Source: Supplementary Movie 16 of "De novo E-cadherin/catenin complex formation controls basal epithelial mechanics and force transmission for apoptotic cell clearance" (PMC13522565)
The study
The authors film the surface epithelium (enveloping layer) of living zebrafish embryos and test what cell adhesion proteins do when epithelial cells interact with apoptotic cells.

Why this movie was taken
To follow a catenin only in the epithelial cells, apoptotic cells from a donor embryo (Bax mRNA plus a Lyn membrane marker, tdTomato or Cerulean) were transplanted into a wild-type host expressing EGFP-β-catenin. Left: presumably β-catenin, in a purple-to-yellow intensity scale (brighter = more signal). Right: presumably the target membrane marker, grey. Top: view labelled "Interior"; bottom: "Reslice", a side view through the stack. The asterisk marks a target. The printed clock, read as h:min:s, runs from 00:00:00 to 00:08:58. Scale bar lengths are not stated for this movie (10 µm in x and z in the related α-catenin figure).

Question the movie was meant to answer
Where is β-catenin in the epithelial cells over time, and does its distribution change around an apoptotic target?

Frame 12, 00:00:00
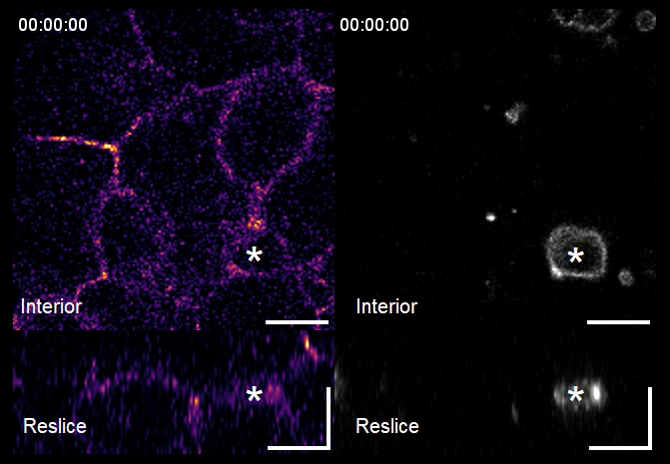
The enveloping layer is a thin epithelial sheet covering the zebrafish embryo, and besides acting as a barrier it can clear dying cells, extending protrusions and phagocytic cups around them. Its cells hold together through adherens junctions, where β-catenin binds the cytoplasmic tail of E-cadherin and recruits α-catenin, which links the complex to actin. β-catenin also has a cytoplasmic pool, so weak diffuse signal is expected. Here only the host makes EGFP-β-catenin, while the Bax-killed donor cells carry the membrane marker, so β-catenin signal beside a target should belong to host cells. The experiment asks whether this junctional protein also gathers where epithelium meets corpse.

At the start, host β-catenin lines the cell borders, most strongly along one junction and the vertex where it ends. Fainter rounded outlines, one of them arched in the side view, probably belong to deep cells or curved undersurfaces cut by this interior plane. The target is a rounded body with an intact membrane outline, and smaller donor fragments lie nearby. Host β-catenin already forms uneven patches at two sides of the target rather than a closed ring. These could be early contact sites, or ordinary host junctions that happen to abut it; one frame cannot separate the two, nor show whether the target is already being engulfed.

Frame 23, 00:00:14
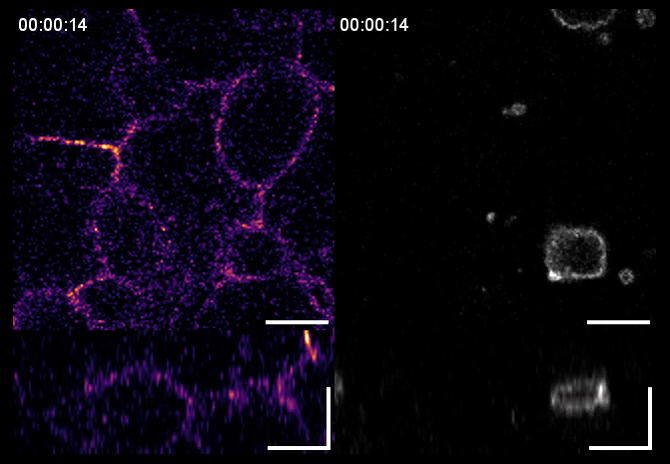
Host membrane carrying β-catenin now borders the target on most sides. The signal traces a faint, patchy outline that matches the donor membrane in size and position, with a dark interior. The concentrated patch at the target's upper edge has given way to a thinner line along that edge, and signal along the lower edge looks more continuous. Since the donor cell should not make EGFP-β-catenin, this outline probably belongs to host cells pressed against it or starting to wrap it.

I would not call this recruitment yet. The other cell outlines also sharpened or shifted, and the target looks taller and hollow in side view, so 14 seconds of tissue movement through the imaging plane could explain much of the change. The target outline is no brighter than neighbouring cell outlines and much weaker than the strong junction, which stays in place. The target keeps its size and intact membrane, so there is no sign yet of internalization.

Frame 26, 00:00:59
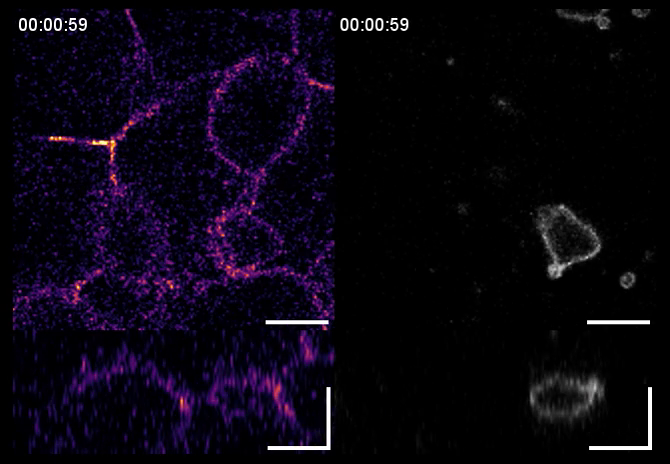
The target is changing shape while the host membrane around it gains β-catenin on one side. Over 45 seconds its squarish outline becomes a wedge, tapering step by step toward a bright knob at the lower corner. The large oval cell nearby keeps its form, so general tissue movement is not enough to explain this. Host protrusions could be squeezing or pulling the target, or its own apoptotic actomyosin could be contracting; the knob may be a bleb or an attached fragment.

Host β-catenin now forms a thicker, patchy band along the target's left and lower sides, clearest in the last 15 to 30 seconds, while the right side stays faint. Parts of the band exceed the neighbouring deep-cell outlines, though not the strong junction. That fits local accumulation better than before, but folded or obliquely cut host membrane would also look thicker. In side view, host signal covers the target's top and slopes down one flank, without a visible closed cup.

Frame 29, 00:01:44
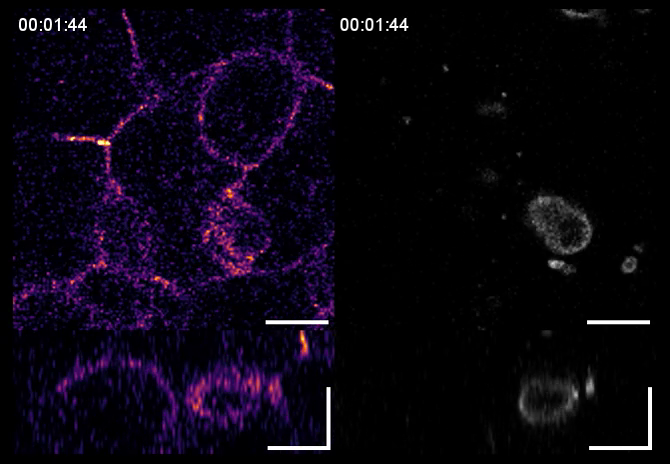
The host membrane now appears to be wrapping the target from above downward, with β-catenin enriched along it. In side view, host signal goes from an arch over the target to a strong flank on one side by 1:29, then to a nearly complete ring just outside the donor membrane, though the underside stays faint. This is probably a phagocytic cup deepening; closure is not shown. The flank now clearly outshines the thin arch over the neighbouring cell, which strengthens the case for local β-catenin accumulation. In the interior view the band has broadened into a patchy zone over the target's left and lower parts. Some of that is membrane cut face-on, since the target's own membrane also looks speckled there.

The target rounds from a wedge into a smooth oval as the knob comes away as small beads. The knob was therefore a bleb or attached fragment, and its release may have relieved tension that held the wedge shape. Host squeezing could also have severed it.

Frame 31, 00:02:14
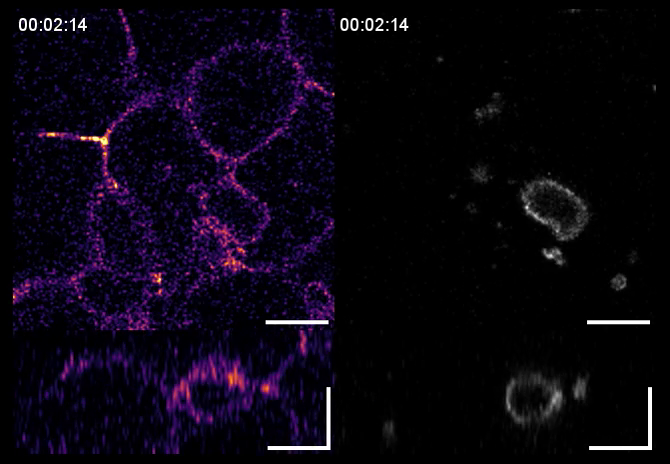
The host cell now appears to be carrying the target away from its shed beads while draping over it and pressing into one side. Relative to the strong epithelial junction, the target has moved about three quarters of its own later diameter since 0:14, toward the large oval cell, whereas the beads stay behind and a gap opens between them. The target's movement is therefore more than tissue drift, and host pulling is the likeliest cause, although no force is reported.

The target's smooth oval becomes bean-shaped, with a shallow notch along its lower left edge. The host's β-catenin condenses along that edge, from a diffuse patchy zone into a streak by 1:59 and then a patchy wedge, while the opposite side keeps a thin outline. Local host pushing or constriction could make this notch, but so could contraction of the dying cell's own cortex.

β-catenin is also concentrated beside the beads, so the host may be gripping fragments separately. In side view, the matching spot connects through a strand that climbs toward a strong, probably epithelial, junction, which suggests that the enveloping membrane is continuous with the surface epithelium. A thick β-catenin dome covers the target, but its underside remains faint and patchy, so I still cannot call the cup closed.

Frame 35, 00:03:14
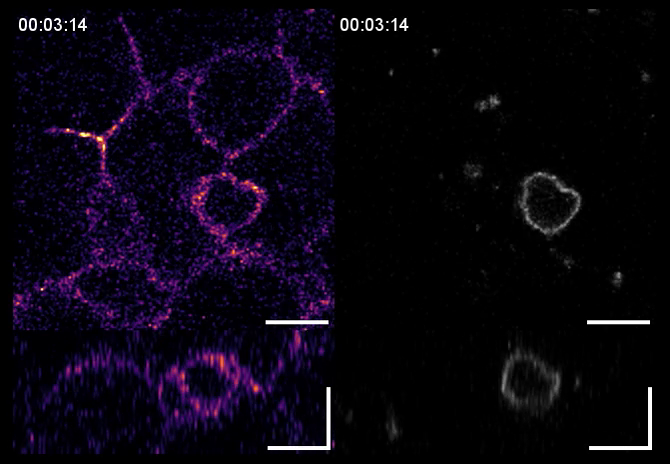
The host membrane now surrounds the target on nearly every side, and the enclosed target is rising toward the surface. In side view β-catenin fills in along the previously faint underside from 2:44, giving an almost complete ring by 3:14, and the interior view also shows a ring. The phagocytic cup is probably closed or close to it, but a narrow opening could hide in the depth blur. The target's centre climbs by roughly a quarter of its diameter between 2:29 and 3:14, while the roof of the neighbouring deep cell stays level, so the epithelial cell is probably drawing it in. The strand toward the surface junction persists, as expected if the engulfing membrane is still attached to the epithelium.

β-catenin also redistributes around the target, though not in step with its shape. The lower-left notch is deepest at 2:29 and gone by 2:44, when the β-catenin patch there is at its densest; the patch shrinks only afterwards. A bright stretch then appears on the upper right at 2:59, before a new notch forms there by 3:14 and makes the target heart-shaped. The second sequence fits local host constriction, probably by actomyosin linked to the catenins, but the first shows that dense β-catenin can outlast the indentation. Contraction of the target's own cortex remains possible. The shed beads fade from this plane; their uptake cannot be judged.

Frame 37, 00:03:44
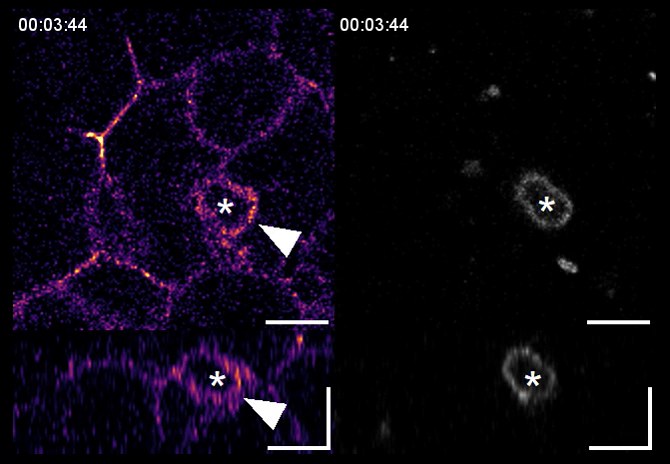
The target keeps rising, and the host's β-catenin concentrates on one flank of the membrane around it. By 3:29 it forms a bright arc on the side that was notched, and by 3:44 it runs down that side and beneath the target in both views, where the authors' arrowhead points. The opposite upper part of the rim is weaker and patchier. This asymmetry probably marks where adhesion complexes cluster, perhaps near a late-closing or still attached part of the cup, but no opening or sealing is resolved.

The notch relaxes within 15 seconds while the β-catenin arc persists, so again enrichment does not simply track inward pushing. At 3:44 the target appears as a smaller, tilted oval with a speckled interior. Much of that change probably reflects a cut through its lower cap: in side view the body has climbed past the level it held at 2:59, and its height is nearly unchanged. The smaller outline is therefore not evidence of shrinkage.

Nearby epithelial borders also sharpen, suggesting that the plane meets them closer to junction level, which may add to the change. The strand toward the surface junction is less distinct, so loss of that attachment is possible but unproven. A donor fragment reappears below the target, beside patchy host β-catenin.

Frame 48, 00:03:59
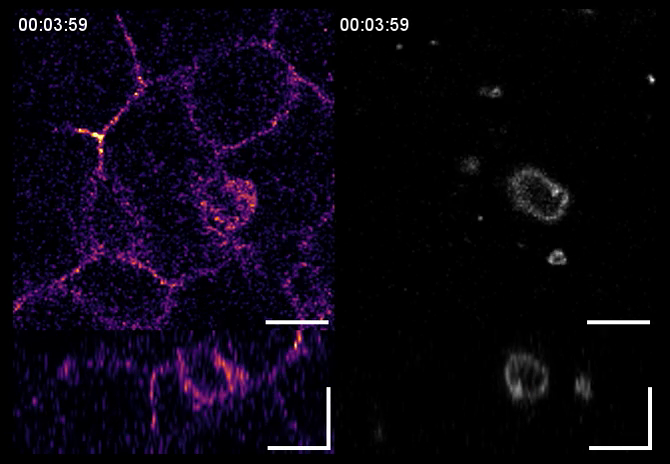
The host's engulfing membrane now carries β-catenin mainly along its flanks and underside, with little on the side facing the embryo surface. In side view the signal makes a U around the target. The top has been weakening gradually since the thick dome of 2:14, while the underside filled in from 2:44, so enrichment has probably moved from where wrapping began toward the closing end. In macrophages engulfing large beads, F-actin likewise clears from the cup base as pseudopods advance and is last seen at the site of scission [PMC4634337]; the catenins may do something similar here. Noisy depth resolution means I cannot tell faint membrane from a real gap.

In the interior view the bright arc gives way to a patchy mesh over the target. Because the target has risen, this fixed plane probably grazes the membrane on its lower side, which would be cut face-on; the side view keeps a dark centre. A line again links the flank to the surface junction, which argues against the lost attachment I suggested. The target gains a small bright membrane fold or vesicle inside its rim, and the separate fragment appears rounder, as a tiny ring.

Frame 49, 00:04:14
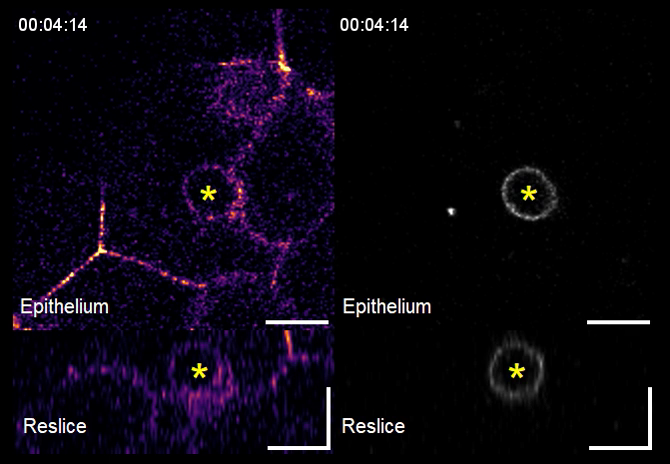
The engulfed target now lies at the level of the surface epithelium, as a round, intact body bordered by host membrane. The view label switches from "Interior" to "Epithelium" here, so the abrupt new junction pattern comes mainly from a new plane and says nothing about speed. The side view runs on without such a jump and shows that the ascent is real but gradual: since about 1:59 the target's centre has climbed roughly half its own diameter, mostly between 2:29 and 3:29, and is now about level with the roof of the neighbouring deep cell that it started well below. That fits a corpse being drawn up into an epithelial cell.

Within this plane, host β-catenin makes only a thin, weak outline around most of the target. It is strongest on the flank that meets another cell border, where contact between host cells could contribute. The epithelial junctions and vertices are far brighter. In side view, signal is dimmer on most sides than at 3:59, while the underside stays diffusely enriched, so the fall is not explained by the change of plane in the upper view alone. β-catenin may be leaving the engulfing membrane, but a shifted section could contribute. The donor outline is now smooth and circular, as expected if it is under less deformation.

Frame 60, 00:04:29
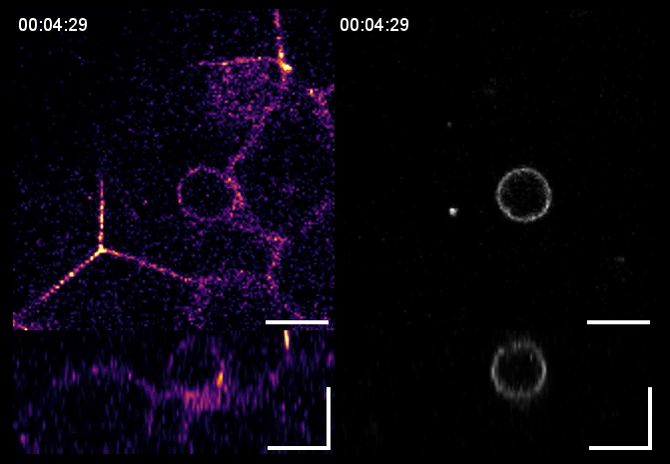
The engulfed corpse now appears to sit inside the epithelial layer, in a thinly coated compartment. In side view the host membrane, continuous with the arch over the neighbouring deep cell, passes beneath the target and rises beyond it. If that line is the basal boundary of the epithelium, the target lies above it, as expected of a phagosome in an epithelial cell. Final separation from the basal membrane remains unresolved.

Host β-catenin forms a thin, weak, nearly complete ring around the target. It stays concentrated in a broad patch beneath it and, newly, in a compact focus low on the flank facing the cell border. These may be adhesion complexes left where the cup closed or still joins the basal membrane. However, a faint stalk continues from the patch down between deep cells, so contacts among deep cells, or between them and the epithelium, could supply part of it, and overlapping host membranes could brighten the focus.

The reference junctions barely move, so the target's slight rounding is probably real, consistent with relaxed squeezing. Its membrane remains intact, with no sign of digestion.

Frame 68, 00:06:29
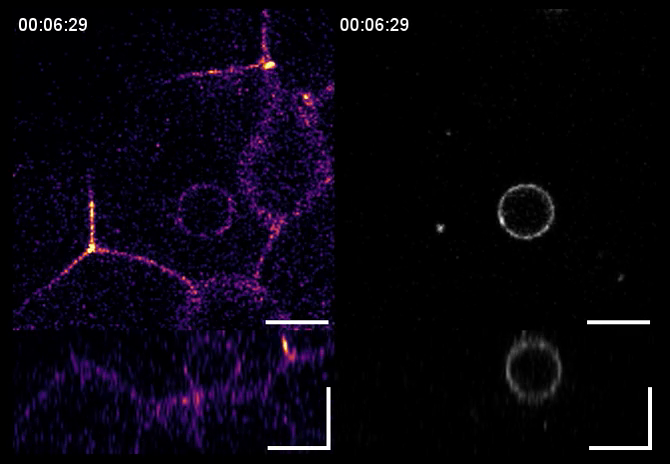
The engulfed corpse now probably sits in a sealed phagosome inside the epithelial cell, and the compartment's membrane carries a low, steady level of β-catenin. The host ring stays thin and nearly closed around the target in the epithelial plane, with little change in strength. A dark gap opens between it and the neighbouring border from about 5:29 and is clear by 6:29. The bright flank at 4:29 therefore belonged largely to that border, not to a specialised part of the phagosome. A shifted cut may widen the gap, since the face-on patch near the upper junction also disappears.

In side view the ring rests above the continuous host membrane. The compact focus on the flank dims at 4:44, is visible again at 4:59 and no longer stands out by 5:14, so it lasted longer than a single frame. The broad β-catenin patch beneath the target loses more than half of its brightest area by 6:29. What remains lies under the side of the target away from that flank, where deep cells meet below the epithelium. Adhesion complexes may disperse after closure, but some of this signal could be ordinary adhesion between the epithelium and deep cells, which depends on E-cadherin [PMC2853574]. Bleaching alone is unlikely because the epithelial vertices stay bright. Scission from the basal membrane is still not resolved.

The target drifts a short way relative to the junctions but keeps its size, roundness and intact membrane, so there is no visible digestion.

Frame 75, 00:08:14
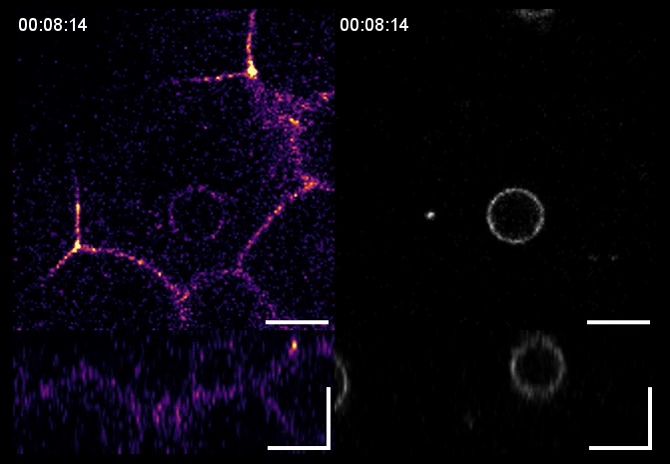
The phagosome membrane keeps a thin coat of β-catenin for most of this interval, then looks weaker at the end while the corpse inside stays intact. The host ring is nearly continuous at 6:59, becomes more broken from 7:29 but with a similar average strength through 7:59, and is about 40% dimmer at 8:14. The donor membrane stays sharp and the same size, so the plane still cuts the target well, and the bright epithelial vertices argue against general bleaching. Adhesion complexes may be dissociating or leaving the phagosome as it matures, although one dim time point on a ring this close to the noise makes the loss tentative.

In side view, the target stays above the host's lower boundary. The remaining β-catenin clump is dim and scattered and no longer lies beneath the target: the two have moved apart, and the clump sits beside it, over the place where deep cells meet. That separation suggests that much of this late signal belongs to deep-cell contacts rather than to the phagosome, so its dimming is weak evidence for dispersal after closure. Scission remains unresolved.

The target largely moves with the drifting epithelium, as expected of cargo inside a cell. The neighbouring oval outline gives way to a long, sharp border, probably because the cut now passes at a different depth there. No digestion is visible.

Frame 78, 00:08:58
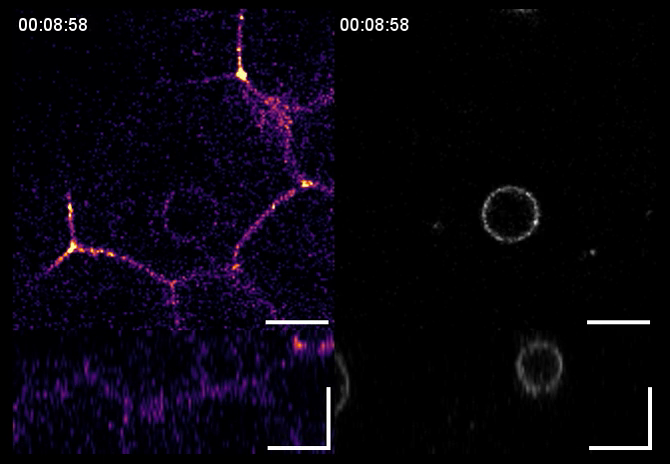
The epithelial cell holds the corpse in a stable phagosome whose membrane keeps only a low level of β-catenin. The host ring stays dim and patchy at 8:28, recovers slightly at 8:43 and is clearer on one side at 8:58. It remains well below its strength between 4:29 and 6:29, so the fall at 8:14 was partly fluctuation but not only that: a modest loss fits best. Donor spots brighter than the target's rim mostly leave little trace in the β-catenin image, so this residual ring is probably real host signal rather than spillover. The surrounding vertices remain bright, and the lower borders straighten and sharpen, probably because the cut meets them nearer junction level.

The target drifts with the epithelium and keeps its diameter and intact membrane, so digestion has not visibly begun. Its narrower side profile is probably an off-centre cut. The scattered β-catenin clump persists to one side of it, at the meeting point of deep cells.

Across the movie, β-catenin gathers on the engulfing membrane during wrapping, shifts toward its flanks and underside as the target rises into the epithelium, then becomes sparse after apparent closure. This suggests transient catenin-based adhesion during uptake, perhaps coupling the cup to actin. The change of view at 4:14 complicates brightness comparisons in the upper view, although the side view shows the same fall, and scission was never resolved.

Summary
The enveloping layer clears dying cells by wrapping them in its own membrane. β-catenin normally couples cadherin to actin, via α-catenin, at junctions between its cells. At 0:00 host β-catenin marks cell borders, with only patches beside the target. By 1:44 host membrane arches over the target and down its flanks, with β-catenin above the level on neighbouring deep-cell outlines, probably in a deepening phagocytic cup. The target goes from squarish to wedge to oval, sheds beads, is displaced away from them by most of its diameter by 2:14, and is notched on one side and then the other (2:14–3:14). A nearly complete ring surrounds it by 3:14. It rises about half its diameter toward the surface, mostly between 2:29 and 3:29. β-catenin then concentrates on one flank (3:44) and along the flanks and underside (3:59). From 4:14 the view is of the epithelial plane. At 4:29 the target is round and thinly outlined, above a broad β-catenin patch that is much reduced by 6:29; its remnant later lies beside the target, where deep cells meet. By 8:58 the target probably sits in a phagosome with only a low level of β-catenin. Its membrane stays intact, so digestion is not visible.

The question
The movie answers this partly. β-catenin stays strong at epithelial junctions throughout, and its distribution around the target does change: patchy at 0:00, enriched on the enclosing membrane at 1:44 and 3:44, mainly beneath the target and on one flank at 4:29, and sparse at 8:58. The side views at 1:44, 3:44 and 4:29 are the best evidence, because they continue across the change of view at 4:14. Several limits remain. No second host marker separates recruitment from folded or doubled membrane, and deep host cells may also carry EGFP-β-catenin and supply part of the patch beneath the target. Closure and scission are unresolved, and this is one target. Localization alone does not show that β-catenin is needed for uptake.

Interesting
First, the target deforms repeatedly before apparent closure and becomes round afterwards. Host actomyosin may squeeze it, or its own cortex may contract. β-catenin does not settle this: it brightens before the second notch, but the first notch has gone by 2:44 while the patch there is at its densest. Imaging host myosin and F-actin, and inhibiting myosin separately in donor or host, would distinguish them.

Second, β-catenin enrichment moves gradually from the top of the target (2:14) to its flanks and underside (3:59) while the target is displaced and lifted. Adhesion complexes may follow the closing rim, as F-actin does in macrophages engulfing large beads [PMC4634337]. I am moderately confident of the shift, less of the mechanism, and the patch beneath the target may be partly deep-cell contacts. Fast volumetric imaging with a host membrane marker and a dye-access test for closure would check it.

Third, the apparent phagosome carries little β-catenin within minutes, while junctions stay bright. In side view, signal around the target falls by about a third between 3:59 and 4:14 and by about half by 6:29; the thin ring in the epithelial plane then holds until about 7:59 before dimming. Complexes may be lost from the phagosome or excluded as the cup seals. I am fairly sure the level is low, but not how it becomes so. Co-imaging E-cadherin, β-catenin and early phagosome markers such as PI3P or Rab5 would test this.

